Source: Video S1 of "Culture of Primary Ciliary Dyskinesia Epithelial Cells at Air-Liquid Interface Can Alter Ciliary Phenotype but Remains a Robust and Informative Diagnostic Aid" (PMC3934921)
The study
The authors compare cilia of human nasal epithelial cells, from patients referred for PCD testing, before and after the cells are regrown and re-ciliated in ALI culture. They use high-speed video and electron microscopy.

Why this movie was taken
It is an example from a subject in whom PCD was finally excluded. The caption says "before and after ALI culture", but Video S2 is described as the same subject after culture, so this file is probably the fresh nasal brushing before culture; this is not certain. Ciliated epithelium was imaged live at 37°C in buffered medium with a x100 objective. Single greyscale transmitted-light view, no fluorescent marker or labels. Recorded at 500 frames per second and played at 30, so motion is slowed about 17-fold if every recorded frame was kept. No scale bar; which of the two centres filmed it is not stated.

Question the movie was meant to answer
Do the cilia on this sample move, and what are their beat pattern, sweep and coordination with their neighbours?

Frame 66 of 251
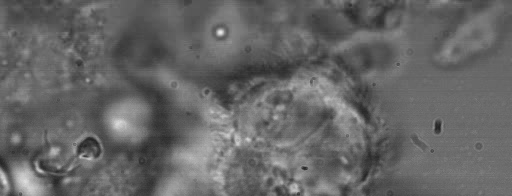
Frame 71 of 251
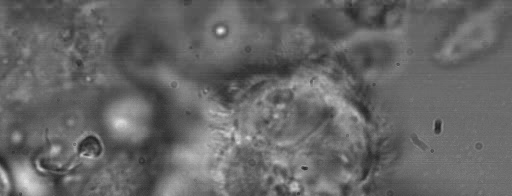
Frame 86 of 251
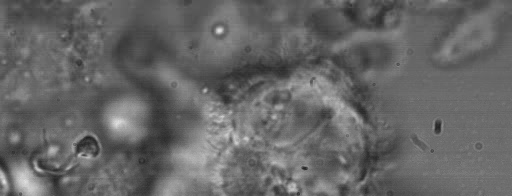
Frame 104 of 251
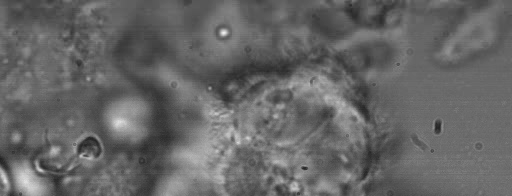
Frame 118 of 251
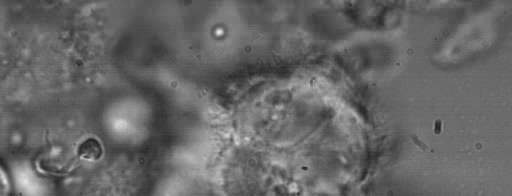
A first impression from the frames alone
The particle returns into focus while the neighbouring cilia still hold their comb. In frames: the particle is a dark ring at 65-66, shrinks by 71 and is a small bright point at 72. It is also a bright point at 179. At both times the shafts beside it are still in the comb, and they leave it only at about 72-80 and 180-188. Established knowledge: at this scale viscosity stops fluid motion almost as soon as the driving surface stops, so the particle should not coast during a hold. Inference: something other than the visible shafts moves it back. Candidates are elastic recoil of a mucus strand or tether, cilia of the same cell moving out of plane, or comb tips that still move through focus while looking still from the side. The notes credit this patch with moving the particle but do not explain the early return.

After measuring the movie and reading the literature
Particle returns with its nearest cilia
A speck bobbing beside beating nose-cell cilia sharpens back into focus a few milliseconds before cilia farther along the edge leave their pause, but at about the same moment as the cilia next to it, so the early return mostly reflects cilia taking turns along the edge.

A small particle bobs beside the upper end of a ciliated flank. The first reader saw it return to focus while neighbouring cilia still held a comb-like pose, and suggested that something other than the visible shafts moves it back.

What could not be tested comes first. Brightness is not calibrated depth, there is one focal plane, and mucus was not removed, so the cause of the particle's motion stays open.

The return is real in 4 of 5 beats, with half-return at frames 71.9, 127.7, 177.7 and 235.6. In the first beat the particle stays bright. Camera drift is excluded by fixed dust; tissue shake was subtracted.

Whether the particle is early depends on which shafts are used. Shafts about 30-40 pixels along the flank start back after the particle in 4 of 4 returns, by 2.5-3.7 frames, or 5-7 ms if filmed at 500 frames per second. Shafts next to the particle (y 99-107) start within 1 frame of it in 4 of 4. The delay between the two groups is positive in 4 of 4 returns at all four levels tested. Motion beside the particle is above its cycle median during each return. So the reader compared the particle with cilia that come late in a local wave.

Several results limit this. Adjacent shafts pause about as long as the far ones, so they are earlier, not free of a hold; the pointed track seen in the kymograph does not change that. The very closest strip is inconsistent between levels. Halfway through the return the particle leads the adjacent strip in 3 of 4. The ring is darkest at 67 and 229, 3-4 frames before the adjacent strip starts back, and a weak time-mirror test also puts the particle's turn first. A tether or out-of-plane cilia starting the return are therefore not excluded, though they are not needed for the timing of the brightening.

The other three movies gave no confirmed comparable particle, so repetition is not testable. The conclusion covers one particle on one flank.

The source paper uses the movie as an example of poor coordination and reports no particle or delay; both figures and all three tables were viewed. Phase lag between nasal cilia and beads that follow fluid without inertia are known (PMC5510807). Mucus recoil is known at centimetre scale in cystic fibrosis pigs (PMC9060506). The likeliest reading, about 70%, is an ordinary wave delay, of low interest.

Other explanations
1. Elastic recoil of a mucus strand or tether, about 10%. For: the particle comes back near the same place each cycle, and its darkest ring precedes the adjacent strip's start in 2 of 2. Against: no strand seen; adjacent cilia start back within 1 frame of the brightening in 4 of 4, so recoil is not required. Not excluded.
2. Out-of-plane cilia, or tips moving through focus, about 12%. For: motion largely through focus; same turning-point lead. Against: visible adjacent cilia account for the brightening. One focal plane cannot exclude it.
3. Overlying shafts or tissue shake, about 5%. For: side fringes at 117-122 and 173-176 suggest some optical overlap. Against: ring-to-point change is a coherent series over several frames, slower than the 48 Hz shake; dust rod fixed.
Remainder: unresolved.

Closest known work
Nearest: PMC5510807 (opened in passages): micro-beads beside human nasal ciliated edges; neighbouring cilia beat with a small phase lag, phase is measured along the edge, bead Stokes number about 1e-4 (effectively massless). Same: nasal brushing, particles by cilia, phase along the edge. Differs: beads on straight paths for mean flow. Left as new: only that one bobbing particle in this movie sharpens in step with its nearest cilia, a small detail.
PMC6197291 (opened in passages): beads on tips of isolated tracheal cilia tracked in 3D; differs: isolated, attached.
PMC9060506 (opened in passages): microdisks recoil on mucus strands in CF pigs; differs: centimetres, seconds.
PMC11444503 (search opening only): metachrony in human bronchi and ferret trachea.

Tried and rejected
First particle tracker jumped to the dark patch after about frame 105; replaced by a fixed window. Raw flow carried tissue shake; repeated after stabilisation. A check's particle brightness was unfiltered, so it is used only for the cross-correlation. A check compared unequal levels (15% against 25%); a check repeats this at matched levels and smoothing. My earlier claim that adjacent cilia do not pause was dropped: the dwell test did not support it. Cycle 1 left out because the particle never left focus. Frequency maps and blob search gave no comparable particle elsewhere.

